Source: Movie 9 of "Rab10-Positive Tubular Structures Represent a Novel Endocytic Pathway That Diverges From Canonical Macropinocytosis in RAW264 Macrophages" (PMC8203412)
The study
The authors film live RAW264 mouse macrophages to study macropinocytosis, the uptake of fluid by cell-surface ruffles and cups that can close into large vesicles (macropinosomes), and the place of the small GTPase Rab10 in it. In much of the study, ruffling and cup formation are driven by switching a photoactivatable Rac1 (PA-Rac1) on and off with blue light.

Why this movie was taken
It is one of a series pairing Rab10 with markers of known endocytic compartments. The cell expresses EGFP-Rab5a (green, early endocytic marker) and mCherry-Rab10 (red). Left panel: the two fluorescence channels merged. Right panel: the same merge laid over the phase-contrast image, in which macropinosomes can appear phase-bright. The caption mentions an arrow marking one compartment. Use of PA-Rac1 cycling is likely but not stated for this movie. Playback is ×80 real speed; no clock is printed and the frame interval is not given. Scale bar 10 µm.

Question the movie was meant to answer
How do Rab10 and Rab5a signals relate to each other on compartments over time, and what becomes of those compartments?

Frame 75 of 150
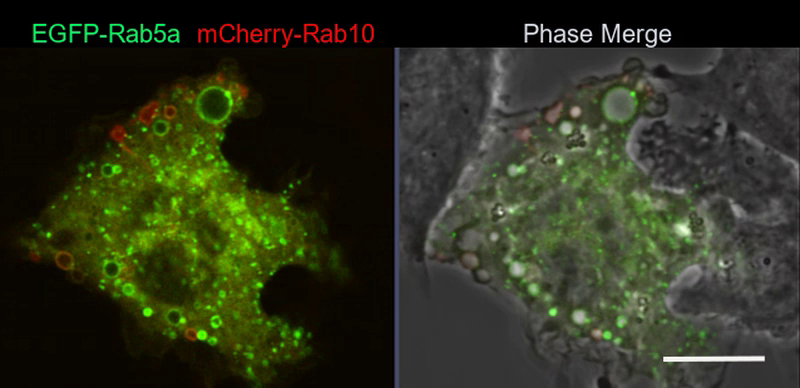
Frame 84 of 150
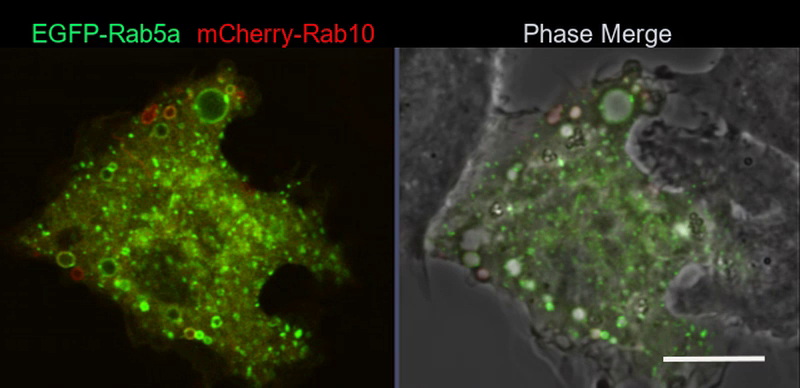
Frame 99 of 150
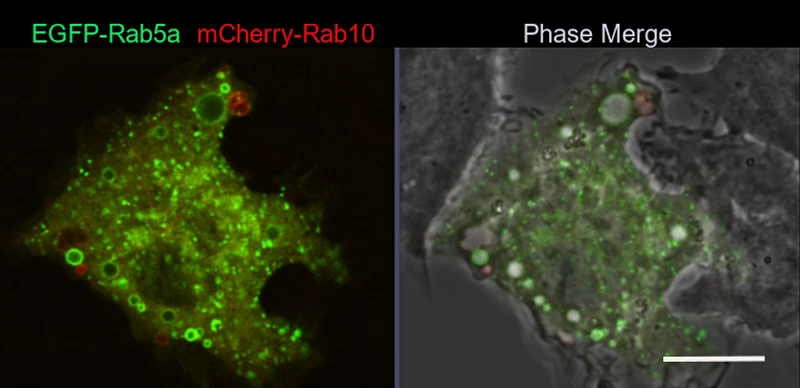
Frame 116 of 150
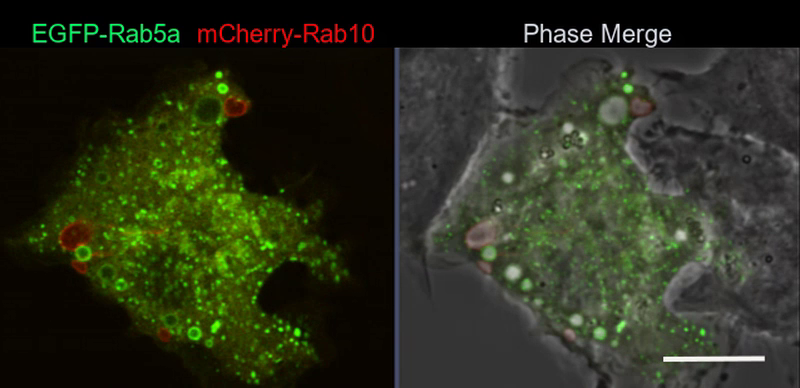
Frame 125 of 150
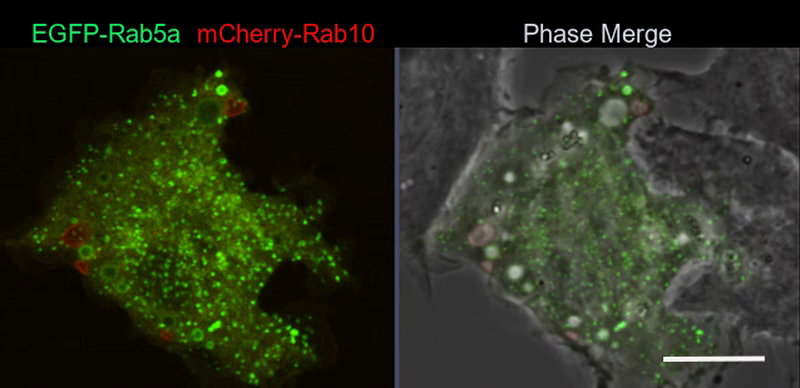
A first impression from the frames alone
Rab10 loads late onto a compartment that already exists, and Rab5a does not follow. Seen: the body is visible in phase without an obvious rim of either Rab from about 73-77. It fills with Rab10 from about 98-107, sends out long inward Rab10 strands around 111-120, then shrinks. No continuous Rab5a rim forms, although a strongly Rab5a-positive vacuole touches it throughout. Known: in the usual picture Rab5 joins a macropinosome around or soon after sealing. Inference: this body may be a large cup or unsealed vacuole whose lipid state delays Rab10 recruitment, or an older compartment re-entering a Rab10 state. The loading begins roughly as the touching ring finishes losing Rab10, so local redistribution of Rab10 is conceivable but unproven. Rab10 here follows compartment formation instead of marking it.

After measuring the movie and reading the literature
Rab10 coats a macropinocytic pocket over a minute late
In one pocket of one live macrophage, a fluid-filled space visible for at least 80 seconds without detectable Rab10 enrichment takes on a bright Rab10 coat over about 50 seconds, sends out Rab10 strands and shrinks without gaining a Rab5 ring, while the vacuole touching it does the reverse.

Openness, height in z and lipid state of this body cannot be tested on this film, so what causes the delay stays open.

What is seen is one pocket in one cell. Each acquisition fills about three file frames; matching Fig. 6B by eye gives about 10 s each (inferred). A phase-dark arc appears around frames 60-63 and a clear lobed body by 72-75. From 75 to 96 it is a dark hole in both channels, so it lies in the imaged plane, and its rim is no brighter in Rab10 than nearby cytoplasm (56-58 against 57-59). From 99-101 the rim brightens to 105 against 53 by frame 113; the body then sends strands inward and shrinks. Rab5a never rises at the rim. The same measurement finds the touching vacuole losing Rab10 (80 to about 64) and gaining Rab5a (47 to 196).

Several readings cut the other way. The interior was already dim at 46-69, so the start is uncertain. Interior Rab10 begins rising one time point before the rim, so roof or floor membrane contributes. A small phase-bright remnant persists to the end, so complete collapse is not shown.

Two further pockets support the order, less strongly. In Movie 3 the arrowed pocket is phase-visible before its rim climbs from about 25 to 188, but its lag is only a few time points and its early rim is not at background; the neighbour that stays a macropinosome was faintly positive and declines. The small pocket below the ring loads late, but its Rab5a reading rises too (12 to 39), so some of the gain is movement into the cell. The other four movies opened cannot settle it.

The likely biology is ordinary for this paper: a probably unclosed macropinocytic pocket takes on Rab10 and tubulates without Rab5. FM4-64 showed other such pockets to be open. An older compartment is less likely but not excluded; a separate Rab10 body lay beside the site until about frame 57. Handover from the touching vacuole is unlikely, since that vacuole had reached its floor some 40 s before loading.

Supplementary Fig. S1B already plots late build-up: flat for about 30 s, then doubling, from about twice background. What is left as new is a longer lag from a Rab10-neutral start, in one pocket. It cautions that a pocket scored Rab10-negative (said to become a macropinosome) may load later; how often is not counted.

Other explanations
1. Focus or z-movement of a pre-existing Rab10 membrane: ~10%. For: interior starts rising a time point before the rim; phase brightness changes. Against: the hole excludes both cytosolic signals in-plane from 75 to 96, and its wall there is not Rab10-enriched.
2. Sealed or older compartment re-entering a Rab10 state: ~10%. For: 80+ s without Rab10; interior already dim at 46-69; a separate Rab10-positive body lay next to this site until ~57; a phase-bright remnant at the end. Against: the arc at 60-75, no Rab5a ring, lobed outline, strands and shrinking.
3. Early body and later Rab10 body are different structures: ~4%. Position and outline are continuous.
4. Handover of Rab10 from the touching ring: unlikely as a main source. The ring reached its floor by 87, ~40 s before loading; the new coat appears along the far side too and is much larger (853 red pixels at 113). The fall elsewhere in the cell (1430 to ~500 red pixels, frames 66-90) fits a shared cytosolic pool but does not test it.
5. Bleed-through, bleaching or scaling: rejected; Rab5a at the rim does not change and cytoplasmic red falls as the rim rises.
6. Lipid delay: untested. Fig. 8 has Rab10-positive pockets low in Akt-PH and Rab10-negative ones high, so a prior PIP3 fall is possible.

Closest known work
Nearest, opened: PMC8203412 (the source). Same pathway and fate, and S1B plots late build-up. Left as new: a rim indistinguishable from cytoplasm first and a longer lag (80 s or more), in 1 pocket.
PMC4179697 (opened at search terms only): review; Rab21 lags Rab5 by about a minute on RAW264 macropinosomes; the passages returned do not mention Rab10.
PMC2726762 (abstract only): Rab21 arrives after PIP2/PIP3 fall; a different Rab, degradative route.
PMC7221108 (abstract only): LRRK2 co-recruits RAB8 and RAB10 to maturing phagosomes; sealed LAMP1-positive compartments.
Liu et al. on LRRK2 and Rab10 on early macropinosomes is known only as cited in the source; two searches did not find it.

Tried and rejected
Automatic segmentation in phase leaked into neighbours; replaced by hand-tracked rim profiles with a cytoplasm control and the touching ring as positive control. Movie 15A: weak Rab10 outlines precede the strong ring at 32-38, too crowded to count. Movie 15B: already loaded after a jump (154 to 157). Movies 10, 11 and 14: no phase channel. Handover from the ring did not fit the timing.

